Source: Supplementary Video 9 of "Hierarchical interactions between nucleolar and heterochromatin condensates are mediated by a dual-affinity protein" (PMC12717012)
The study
The authors use live imaging, genetics and simulations in Drosophila melanogaster embryos and cultured cells to ask how two nuclear condensates, the nucleolus and pericentromeric heterochromatin (PCH), come to be arranged relative to each other, and what happens when the ribosomal RNA genes (rDNA) are removed.

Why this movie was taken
It follows one nucleolar protein in living embryos that have no rDNA and so do not form functional nucleoli; maternally supplied ribosomes let them develop through late embryogenesis. The nuclei belong to the amnioserosa, a tissue with large cells. Green is Pit-GFP, a tagged DEAD-box RNA helicase; magenta is RFP-HP1a, which marks PCH. There is one panel, a merge of both colours, described as maximum intensity z projections. The printed clock runs from 0 min to 74 min in the last usable frame, apparently about 1 min per frame; 0 min is the start of the chosen imaging window. Scale bar 5 µm.

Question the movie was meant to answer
Without rDNA, where are Pit and HP1a relative to each other, and do their distribution, shape or brightness change over time?

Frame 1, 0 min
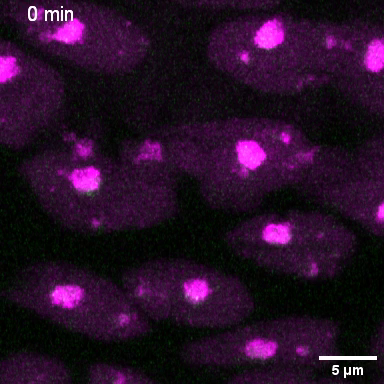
These are interphase nuclei of the amnioserosa, a sheet of large, flat cells over the dorsal side of the embryo, and each one normally holds two neighbouring condensates. HP1a binds H3K9-methylated repeats around the centromeres and, by self-association and bridging, gathers them into PCH. The nucleolus forms on transcribed rDNA, which in flies lies within the heterochromatin of X and Y, so PCH normally sits against it. Pit, the fly relative of DDX18, is a helicase of ribosome assembly that normally concentrates in the nucleolus. Removing rDNA takes away both the pre-rRNA that seeds the nucleolus and its tether to PCH, so the movie asks where Pit goes and what PCH does without them.

At the start, PCH is already well assembled: most nuclei have one compact, slightly irregular HP1a mass about 2–3 µm across, often one or more smaller foci, probably heterochromatin that has not joined the main cluster, and a dim nucleoplasmic pool. Pit forms no nucleolus-like body, but it is not absent: a weak, fairly even Pit-GFP signal already covers nearly all the main HP1a masses and several small foci, above the nucleoplasm. Much of it looks like real Pit rather than RFP bleed-through, because dim HP1a patches between these nuclei carry much less Pit signal for their HP1a. In the merge the strong HP1a signal nearly hides it, leaving only pale traces along some PCH edges.

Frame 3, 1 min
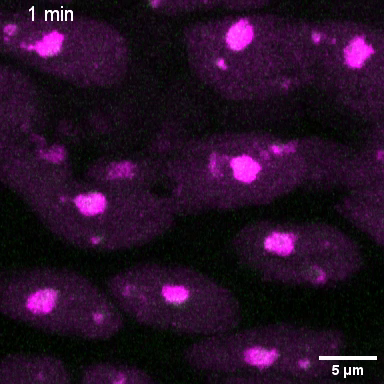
The amnioserosa nuclei are carried about within a moving tissue, while their PCH stays assembled. Neighbouring nuclei shift by different amounts and in different directions, up to about 2.5 µm in a minute, so this is not just uniform drift of the embryo. Pulsatile contraction of these cells, which has a period of 1.5–6 min in other work [PMC4656187], probably contributes. The main HP1a masses remain compact and similarly bright. In the central nucleus, the smaller foci change their apparent arrangement around the main mass, more likely because the nucleus tilted or deformed than because heterochromatin dissolved and re-formed.

Pit still forms no nucleolus-like body and stays weakly spread over the main PCH of the amnioserosa nuclei and over several small HP1a foci. Its signal sits up to about 0.5 µm off-centre from HP1a, but in different directions in different nuclei, and in the left-central nucleus the offset switches to the opposite side within the minute. Noise, or movement between the exposures of the two markers, explains such edge traces better than a Pit layer beside PCH; one minute cannot establish accumulation.

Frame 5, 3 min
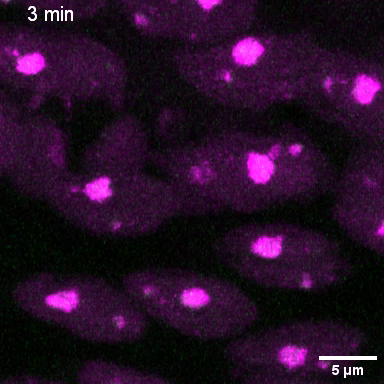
The amnioserosa nuclei are still being carried and deformed by their moving tissue, but its parts move at different times. Most lower nuclei and the left-central one slide about 1.5–2 µm sideways in the first minute; in the second, the upper nuclei shift about 1.5–2.5 µm toward the middle of the sheet. PCH holds together through this: each main HP1a mass changes outline slightly but neither splits nor dims clearly, consistent with a cohesive compartment.

In the central nucleus, the small heterochromatin foci on one side appear closer to the main PCH, while a dim HP1a patch on the other side lies about twice as far away. Nuclear tilting or stretching could do this, or that patch may belong to an overlapping nucleus, so it is not evidence of fusion or separation.

Pit still builds no nucleolus-like body. It stays spread thinly over the main PCH and recurs at small HP1a foci in several nuclei, where it is about as strong relative to HP1a as on the main masses, or slightly stronger. That makes pure noise unlikely and points to a steady Pit association with heterochromatin, without showing growth.

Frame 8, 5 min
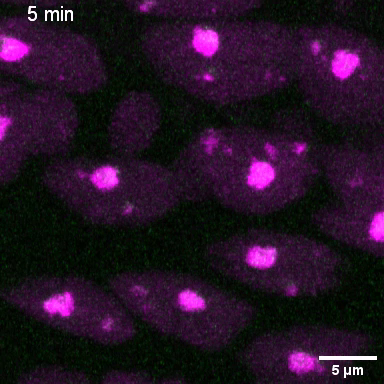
The amnioserosa keeps hauling its nuclei around: the upper row, which had shifted toward the middle of the sheet, now swings away by about 1.5–4 µm, mostly in the first minute, while most lower nuclei move only about 1 µm or less. Such a local reversal fits pulsatile contraction and relaxation of individual cells, though no cell borders are labelled to test it. The main PCH masses remain single and bright, with only flickering outlines.

In the central nucleus, the two nearby HP1a foci remain apart from the main PCH. The dim patch on its other side moves farther off, then returns to about its earlier distance. That reversible change supports tilting or an overlapping nucleus rather than heterochromatin fusion or separation.

Pit remains weak and evenly spread over the main PCH, and it again travels with small HP1a foci, clearest in the upper nucleus, suggesting a real association with heterochromatin. At 5 min it appears shifted to a similar side in most nuclei, as expected if they moved between the exposures of the two markers. The slight rise in Pit-GFP signal also covers the space between nuclei, so it does not show nuclear accumulation.

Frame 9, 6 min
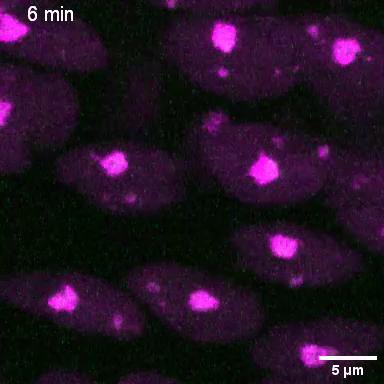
The amnioserosa now carries most nuclei in a broadly shared direction, about 0.5–2 µm in the minute, while still deforming them individually. The small nucleus between the rows almost vanishes, probably because tissue motion took it out of the imaged depth. PCH stays cohesive: the central HP1a mass becomes more angular and the upper one slightly elongated, but neither divides.

Around the central nucleus, the dim HP1a patch now lies in a lobe beyond the nucleus's smooth outline, strengthening the case that it belongs to an overlapping nucleus. The focus on the opposite side moves about 1 µm farther from the main PCH, to the nuclear edge, whereas the focus in the nucleus below moves closer to its PCH. These opposite changes favour nuclear deformation or tilting over directed heterochromatin movement.

Pit's weak signal persists at several small HP1a foci, now including those two, without forming a nucleolus-like body. The earlier Pit-GFP background rise does not continue.

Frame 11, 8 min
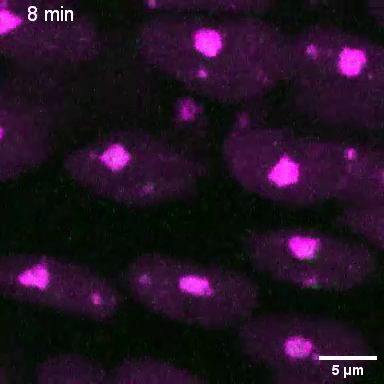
The amnioserosa now pulls its nuclei apart instead of carrying them together: the central nucleus and the one below it move almost 2 µm toward one side, while the lower-left nucleus travels about 3 µm the other way. This probably reflects uneven stretching as cells contract and relax. PCH remains cohesive, and the upper mass returns from slightly elongated to round, so that deformation was reversible.

The dim HP1a patch by the central nucleus separates from it, mostly in the first minute, confirming that it belongs to another, overlapping nucleus. That patch carries almost no Pit, unlike the amnioserosa PCH, so bleed-through from HP1a cannot account for the Pit signal there. One of the two small foci I had assigned to the central nucleus also ends beyond its outline, so it probably belongs elsewhere too.

In the nucleus just below, the Pit signal over PCH now sits about 0.5 µm off-centre, making it distinct along one edge and beside the small HP1a focus. Adjacent rather than mixed Pit assemblies would explain this, but both offsets face the same way, and Pit was centred there a minute earlier, so movement between channel exposures could contribute. No nucleolus-like body has formed.

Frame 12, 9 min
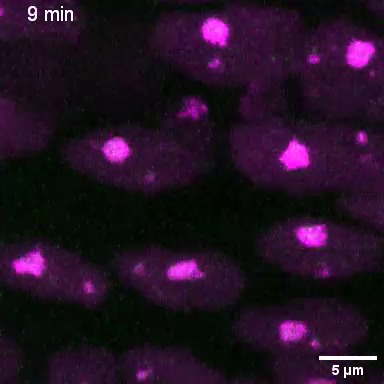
The amnioserosa keeps stretching unevenly while carrying its nuclei in one shared direction, about 0.5–1.7 µm in the minute. The central nucleus and the one below it still separate from the two lower-left nuclei, so the local pulling seen a minute ago has not yet reversed. PCH rides along intact: the central HP1a mass keeps its angular outline, and the others change only at their edges.

Pit gives the more telling result. In the nucleus just below the central one, its trace has left the lower edge of the main PCH and a thin one now lies on the opposite edge. Its weak signal at the small HP1a focus also switches to that side. A paired flip with tissue motion favours displacement between channel exposures over a fixed Pit layer beside PCH, weakening the adjacent-assembly reading I offered at 8 min. Pit probably still associates with these small foci, but its arrangement there is unresolved, and no nucleolus-like body has formed.

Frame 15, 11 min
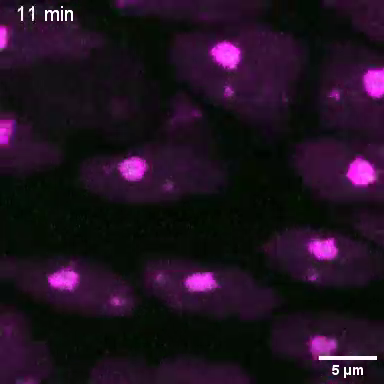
The amnioserosa makes its strongest tug so far, nearly all in the second minute: most nuclei ride about 2–2.5 µm together, but the central one travels about 5 µm, ending near the right-hand edge of the group, while the nucleus below it moves under 1 µm. Such uneven displacement suggests local cell contraction on top of whole-tissue movement. The two lower-left nuclei draw closer together, so the lower sheet is not simply stretching.

PCH withstands this. The central HP1a mass becomes rounder, the lower-left ones more compact, and none splits, as expected for cohesive condensates that deform and recover, though changing viewing angle could contribute. In the nucleus below the central one, the small HP1a focus swings almost 2 µm to the other side of its main PCH in the first minute, then keeps that arrangement. Nuclear rotation or tilting is likelier than directed chromatin transport.

Pit remains weakly spread over the main PCH and at several small HP1a foci, including those in the upper and lower-middle nuclei, with no accumulation or nucleolus-like body.

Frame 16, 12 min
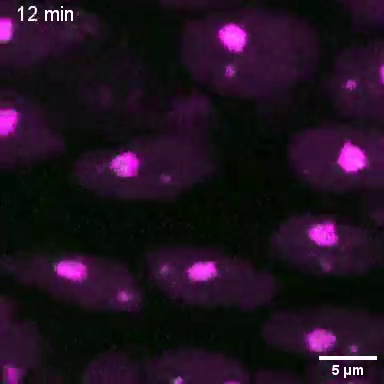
The amnioserosa eases after its strong tug, carrying its nuclei about 0.5–1.6 µm in one broadly shared direction. Motion is still uneven: the two right-hand neighbours slide past each other sideways, and the upper nucleus takes on a smoother oval outline, as if local tension or tilt has changed. PCH stays a single compact mass in each nucleus that remains in view.

In the right-hand nucleus of the lower sheet, the small HP1a focus shifts about 1 µm sideways relative to its main PCH and looks paler and less compact. Nuclear tilting again explains this more easily than chromatin transport. A small focus also becomes visible in the nucleus below, probably by entering the imaged depth rather than forming within a minute.

Pit remains detectable at several small HP1a foci, and a tiny pale speck in the right-hand nucleus lies well away from its main PCH. That speck could be a small Pit assembly or noise. There is still no nucleolus-like body.

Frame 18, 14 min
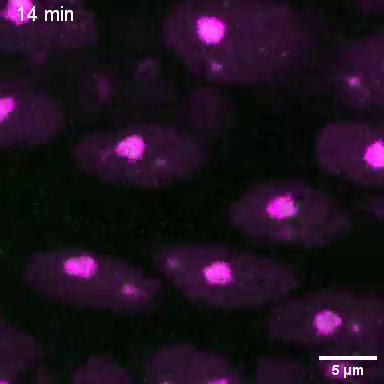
The amnioserosa shears locally: the right-hand nucleus of the lower sheet travels more than 4 µm toward the middle, about 2 µm in each minute, while its upper neighbour, the nucleus I called central until 11 min and from here the right nucleus, moves about 2 µm the opposite way. Adjacent cells probably contract and relax out of step. PCH withstands this, with each main HP1a mass staying single and bright. In the nucleus that was left-central and is now the central one, the mass turns from rounded to wedge-shaped, and the small HP1a focus comes almost 1 µm closer in the second minute but stays separate, so tilting or deformation remains likelier than fusion.

Pit stays thinly spread over the main PCH and at the small HP1a foci. A few tiny pale specks also appear in the upper nucleus away from PCH, faintly at 13 min and more clearly at 14 min, with weaker ones in the central nucleus. These could be small Pit assemblies forming in the nucleoplasm or entering the imaged depth, but noise is not excluded. In the fast-moving nucleus, Pit's signal on PCH shifts toward the other side, about 0.5 µm off-centre, probably through displacement between channel exposures. No nucleolus-like body has formed.

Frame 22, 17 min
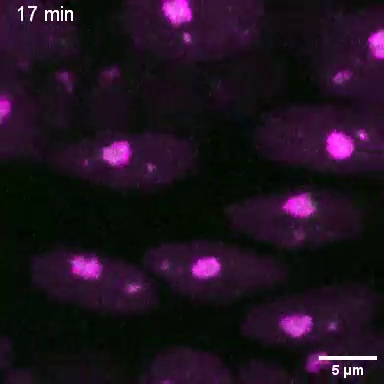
The amnioserosa keeps shearing, but its cells take turns and reverse. The lower-sheet right nucleus, which had moved more than 4 µm toward the middle, springs back about 1.5 µm in the first minute and then slows, while the right nucleus above it swings back about 3 µm over the three minutes and the upper nucleus travels about 3 µm the same way. The lower-right nucleus moves about 2.7 µm, mostly in the last minute. Staggered reversals fit cells contracting and relaxing out of step. The central PCH recovers from wedge-shaped to rounder, and no main HP1a mass splits.

As the right-hand nucleus lengthens and narrows in the last minute, a small HP1a focus appears about 2 µm from its PCH, more likely exposed by tilting or stretching than newly assembled. In the upper-right nucleus, the small focus now looks two-lobed, perhaps a pair of heterochromatin clusters turned into view.

Pit accompanies both of these foci, and in the latter its signal favours one lobe, supporting association with particular small foci; it also still covers the main PCH weakly and evenly. The nucleoplasmic specks seen in the upper nucleus at 14 min fade rather than grow, weakening the idea that Pit was assembling there. No nucleolus-like body has formed.

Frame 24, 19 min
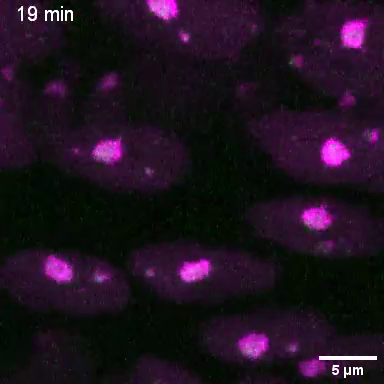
The amnioserosa keeps shearing, with the fastest movement now in the lower sheet: the lower-right nucleus travels about 4 µm away from its upper neighbour, which moves nearly 2 µm the opposite way, mostly in the last minute. PCH tolerates this. The lower-right HP1a mass turns wedge-shaped and then recovers, while the lower-middle one lengthens, and none splits.

The two-lobed focus in the upper-right nucleus comes apart, about 3 µm after one minute and over 5 µm after two, and only one part keeps Pit. The Pit-free part ends at or beyond the nuclear edge, so my heterochromatin-pair reading looks wrong; it probably belongs to an overlapping nucleus.

Pit becomes clearer at several small HP1a foci, sitting beside rather than on HP1a in the lower-left, right and upper-right nuclei. These nuclei move in different directions yet share the same offset, which weakens motion as the cause, though channel misalignment remains possible. Small adjacent Pit assemblies are thus plausible again. No nucleolus-like body has formed.

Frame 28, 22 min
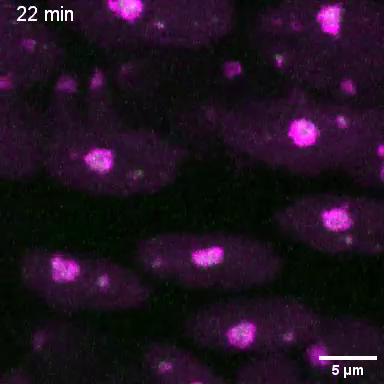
The amnioserosa slides its upper nuclei past the lower sheet: the upper, upper-right and right nuclei travel about 2.5–3 µm one way, while the right-hand nucleus of the lower sheet moves nearly 2 µm the other, mostly between 20 and 21 min. Cells contracting out of step still explain this best. Each main HP1a mass stays whole, and the lower-left one merely becomes notched.

Pit now shows a clearer pattern: nearly every nucleus in view has one small Pit-bearing focus, set apart from its main PCH and usually overlapping a little HP1a. Such regularity suggests a specific residual site, perhaps a minor heterochromatin cluster, rather than random aggregation. Pit also still covers each main PCH, and its brightest parts there have risen slightly, without a distinct core.

The shared Pit offset of 19 min does not last: Pit changes sides in the lower-sheet right nucleus and overlaps HP1a in the lower-left one, so side-by-side packing remains unproven. In the lower-middle nucleus, Pit's signal is displaced about 0.5 µm toward one edge of the main PCH only at 21 min, probably through motion between channel exposures. In the central nucleus, HP1a looks weaker at the Pit focus, though tilt could separate the two. No nucleolus-like body has formed.

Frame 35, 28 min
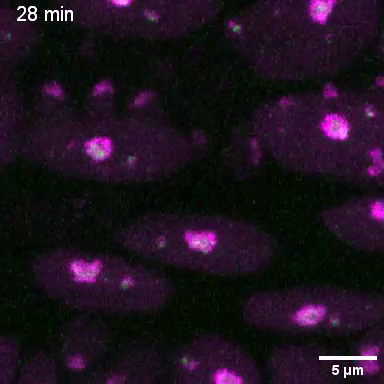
Pit begins to concentrate inside the main PCH. Until now its weak signal covered each HP1a mass fairly evenly; by 26–28 min it is gathered into a smaller, brighter part of the mass, most clearly in the central nucleus, where its peak rises by about two thirds, and less strongly in the upper-right, lower-middle and lower-left nuclei. Pit still marks one separate small focus in most nuclei, without a nucleolus-like body. At 23 min Pit shifts to the same side of several HP1a masses, then returns, as expected from movement between channel exposures. By 28 min its offsets at the small foci point different ways: toward PCH in the lower-left nucleus, away from it in the nucleus below. A fixed channel misalignment cannot explain that, so partly separate Pit and HP1a domains gain support, though local motion remains possible.

The amnioserosa drives its lower-right nucleus about 6 µm past its neighbours, half of that in the last two minutes, while the central and lower-middle nuclei move only 1–1.5 µm. As this nucleus narrows and its PCH stretches along the same axis, its Pit-bearing focus closes on PCH from about 4 to 2 µm. The approach is unusually steady, but this distance holds or changes less in other nuclei, so deformation or tilt is likelier than attraction. PCH stays whole; the lower-left mass deepens its notch.

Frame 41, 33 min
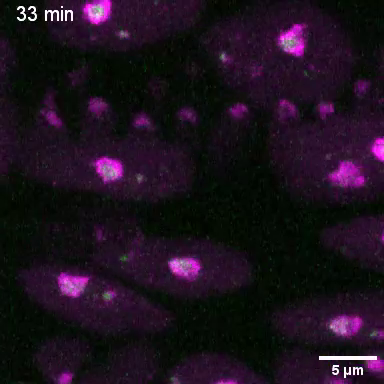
A second tissue layer comes into view as the amnioserosa shifts: a row of small HP1a foci, about 4 µm apart, grows from three to seven or eight across the field. Some cap faint, small nuclei, so these are probably chromocentres of epidermal or internal cells, not amnioserosa heterochromatin. The lobed HP1a mass by the right nucleus likewise passes its main PCH without fusing, moving against that nucleus's own travel, so it probably lies in an overlapping nucleus. Amnioserosa PCH remains cohesive: the lower-left notch fills in, while the upper-right mass becomes triangular.

Pit keeps its brighter patch within the main PCH of the central, upper-right and lower nuclei. The lobed mass, and the small chromocentres, carry far less Pit: at similar HP1a brightness the lobed mass has only about a third of the Pit signal. Bleed-through therefore cannot make these cores, and HP1a alone is not enough to hold Pit.

Pit also keeps its one small focus in most nuclei. In the lower-right nucleus, the earlier approach to PCH partly reverses, from about 2.2 to 2.5 µm, and in the lower-middle nucleus the focus moves from 3.5 to 5 µm away, mostly in the last two minutes, arguing against steady attraction. There it now shows little HP1a, so Pit may not need HP1a to stay clustered. No nucleolus-like body has formed.

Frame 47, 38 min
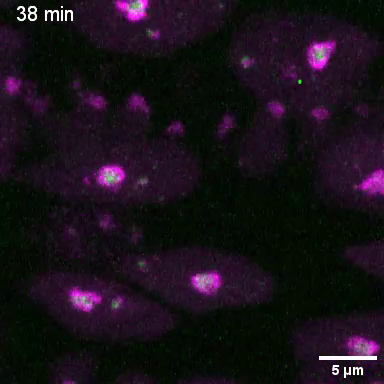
Pit concentrates further inside amnioserosa PCH, without building a nucleolus-like body. In the central and upper-right nuclei, the main HP1a mass surrounds a Pit-weighted centre, and the core brightens in both lower nuclei too. The right nucleus's PCH shows a pale, Pit-bearing centre at 33–34 min before it leaves the field, whereas the lobed HP1a mass of the overlapping nucleus beside it stays almost Pit-free until 38 min. Two comparably HP1a-rich masses with such different Pit content rule out simple bleed-through and show that PCH in some nuclei takes up Pit and in others does not. Without nucleolar RNA competing for it, Pit may partition into amnioserosa heterochromatin, though z projection could stack it over PCH.

The separate Pit focus persists in most nuclei. Its distance from PCH swings by up to about 1 µm between minutes, with no large net change and no shared direction. A sharp speck in the upper-right nucleus exists only at 38 min, so it is probably noise.

The amnioserosa carries its upper nuclei 2.5–3.5 µm, the central one under 1 µm. Below it, small nuclei carry HP1a caps at one matching end, as in Rabl-polarized epithelial nuclei, with no clear Pit signal there.

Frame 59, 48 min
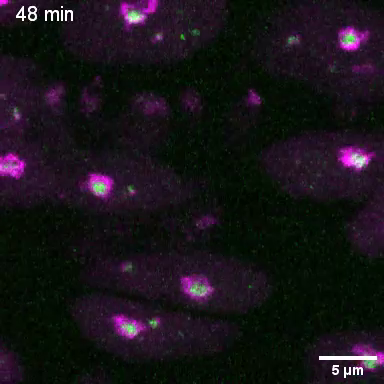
Pit is now condensing inside PCH across the amnioserosa, and not only in the central and upper-right nuclei. Both lower nuclei show a strong Pit-weighted core, and so does the PCH that enters on the right from about 44 min, probably that of the right nucleus returning. The core sharpens from 38 to 48 min: its brightest part gains more than a third while its area shrinks a little, to about 1 µm across. The total Pit signal over PCH grows only modestly, and the rest of the mass holds less Pit than before, so much of this is Pit already in PCH gathering into one place. HP1a forms a shell around it, dimming slightly, and is no longer brighter in the core than around it, as if Pit occupies a subregion of PCH. The core in the central nucleus lies off-centre and shifts between minutes, and in the upper nucleus it sits at one PCH edge. Without rRNA to hold Pit in a nucleolus, it probably binds PCH components, though projection could still stack the signals.

The separate Pit focus persists too, more Pit-weighted in the lowest nucleus. Its distance from PCH falls in some nuclei and rises in another, so there is no shared approach. Two HP1a-free Pit specks in the upper nucleus at 48 min remain tentative.

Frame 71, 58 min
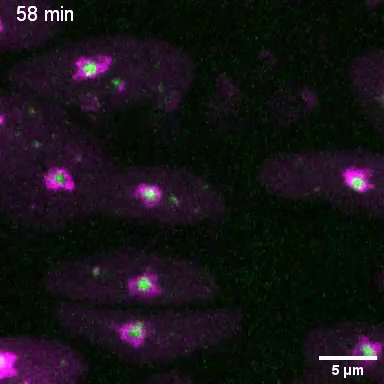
Pit now holds a persistent core inside PCH in nearly every amnioserosa nucleus, so this is a lasting change of location. In the upper nucleus, the core sits near the middle of an elongated HP1a mass rather than at its edge. The left nucleus now shows a Pit-weighted centre with weak HP1a, supporting partial demixing within PCH, although the central nucleus keeps both signals mixed.

In the lowest nucleus, the separate Pit focus reaches PCH by about 54 min; two Pit lobes remain at 56 min, and only one core is visible at 58 min. That suggests fusion, but the focus could be stacked over PCH or out of view. In the lower-middle nucleus, the focus closes steadily from about 6 to 4 µm while the nucleus shortens much less, so chromatin movement or tilting probably contributes. The upper nucleus's spacing barely changes, so approach is not universal. There, Pit sits beside its small HP1a focus from 54 min, strengthening the adjacent-domain reading.

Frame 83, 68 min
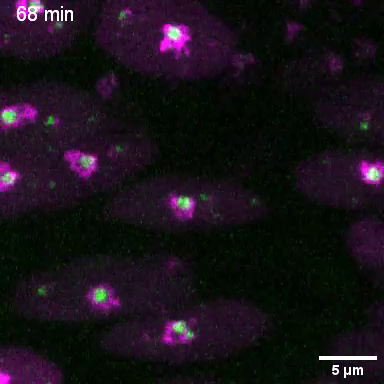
Pit has reached a plateau: across the central and both lower nuclei, the core keeps about the same diameter, near 1 µm, and the total Pit signal over PCH holds steady, so Pit now changes position more than amount. In the upper nucleus, the Pit core moves from the middle of the elongated HP1a mass to one end by about 61 min. From 63 min the mass has two lobes, with Pit in only one, so HP1a alone does not recruit it. The central nucleus's core ends near one PCH edge, extending partial demixing to a nucleus I had called mixed. A nucleus entering above has the same paired arrangement: a Pit core in PCH and a separate focus. Its HP1a is clearly brighter, in PCH and nucleoplasm alike, than in nuclei imaged throughout, so the residents have probably been bleached rather than lost HP1a.

In the lowest nucleus, a second Pit lobe recurs from about 59 min at changing positions around the core and is clear at 68 min, so the fusion I suggested at 58 min was incomplete or only apparent. The lower-middle nucleus's separate focus retreats from about 4 to 5 µm, again arguing against steady attraction. The left nucleus's PCH and core dim together at 64 min and then recover, probably through a change in depth.

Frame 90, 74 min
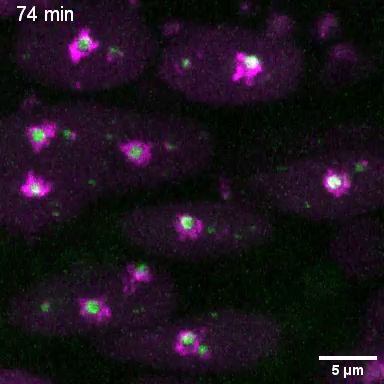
Pit ends the recording as a compact core in the PCH of every clearly visible amnioserosa nucleus, where at the start it was only thinly spread over the HP1a mass. In the lower-middle nucleus HP1a rings the core completely. In the central nucleus the core is well centred at 70 min and most nearly ringed at 72 min, then lies off-centre again at 74 min, so rotation or shifting changes how enclosed a core looks. HP1a and Pit still overlap strongly in the right nucleus, so demixing is uneven or hidden by projection. Beside the lower-middle nucleus, a dim HP1a patch brightens at 73–74 min and shows a Pit core of its own; it probably belongs to an overlapping nucleus moving into the imaged depth.

In the lowest nucleus, the second Pit body separates from about 1 to 1.5 µm by 71 min and stays distinct, so the apparent fusion was not stable. The lower-middle nucleus's separate focus fluctuates between about 4 and 6 µm from PCH, without steady approach.

At the upper nucleus's small focus, HP1a stays about 0.5–0.8 µm to the same side of Pit, while at the lower-middle one the weak HP1a lies in a different direction, supporting adjacent domains over channel misalignment. Without rDNA, Pit probably redistributes within PCH and to residual sites.

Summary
Amnioserosa nuclei gather HP1a-bound pericentromeric repeats into a cohesive compartment, and this needs neither rDNA nor a functional nucleolus. At 0 min PCH is already compact, and Pit, a ribosome-assembly helicase, is spread weakly and evenly over it and over small HP1a foci. By 17–22 min one small Pit-bearing focus stands out in most nuclei, away from the main PCH. From about 26–28 min Pit gathers within the main PCH, and by 48–58 min nearly every nucleus has a compact core about 1 µm across, which then stays the same size to 74 min, bordered or ringed by HP1a. In three nuclei followed throughout, the brightest Pit signal in PCH rises about threefold but the total only about 1.7-fold, nearly all before 50 min, while Pit in the rest of PCH falls. Pit therefore mainly condenses within PCH, with some gain. PCH changes with it, from filled masses to lobed shells. Tissue movement tilts and deforms nuclei throughout, which explains most short-lived rearrangements. Without pre-rRNA to hold it, Pit probably associates with PCH components, then partly demixes from HP1a. The gain could reflect synthesis, GFP maturation or recruitment, which this movie cannot separate.

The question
Pit goes from a thin, even cover on HP1a (0–22 min) to bright cores within the HP1a territory (26–74 min), plus separate small foci beside or overlapping minor HP1a. Pit and HP1a intensities within PCH are positively correlated for the first 30 min and nearly uncorrelated at the end. HP1a stays assembled but changes from a filled mass to an irregular shell; this is not only display saturation, since it also occurs in masses already below saturation. HP1a dims by roughly a third in PCH and nucleoplasm alike, while nuclei that enter late are brighter, so bleaching is the likely cause. The movie answers clearly that distribution, shape and brightness change. It answers only partly how the two proteins are arranged: rings suggest Pit is enclosed, but projections can stack signals, and overlap remains strong in the right and upper-right nuclei. There is no rDNA-containing control here, so the movie alone cannot attribute this arrangement to rDNA loss.

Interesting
1. PCH becomes a lobed shell as the Pit core forms. The core may push heterochromatin outward, or Pit may fill a hollow that PCH makes anyway: in a companion movie of rDNA-free amnioserosa with another tagged protein, PCH also develops a hollow centre while that protein stays outside. The change is fairly certain, its cause is not. Test: deplete Pit, and label individual satellites by DNA FISH in 3D super-resolution.

2. One separate Pit focus recurs per nucleus, often with a little HP1a to one side by the end. It may mark a specific locus or residual RNA site. I am fairly confident that it recurs, but its identity is a guess. Test: FISH for the fourth chromosome, satellites and remaining rDNA-related sequences, plus inhibition of transcription.

3. Not all heterochromatin takes up Pit. A lobed HP1a mass overlapping the right nucleus (about 29–38 min) and the chromocentres of smaller nuclei stay almost Pit-free at comparable HP1a brightness. This argues against bleed-through and against HP1a alone recruiting Pit; cell type or Pit level may decide. I am fairly confident of the difference. Test: single-label controls, and compare Pit levels and PCH uptake across identified cell types, with FRAP.

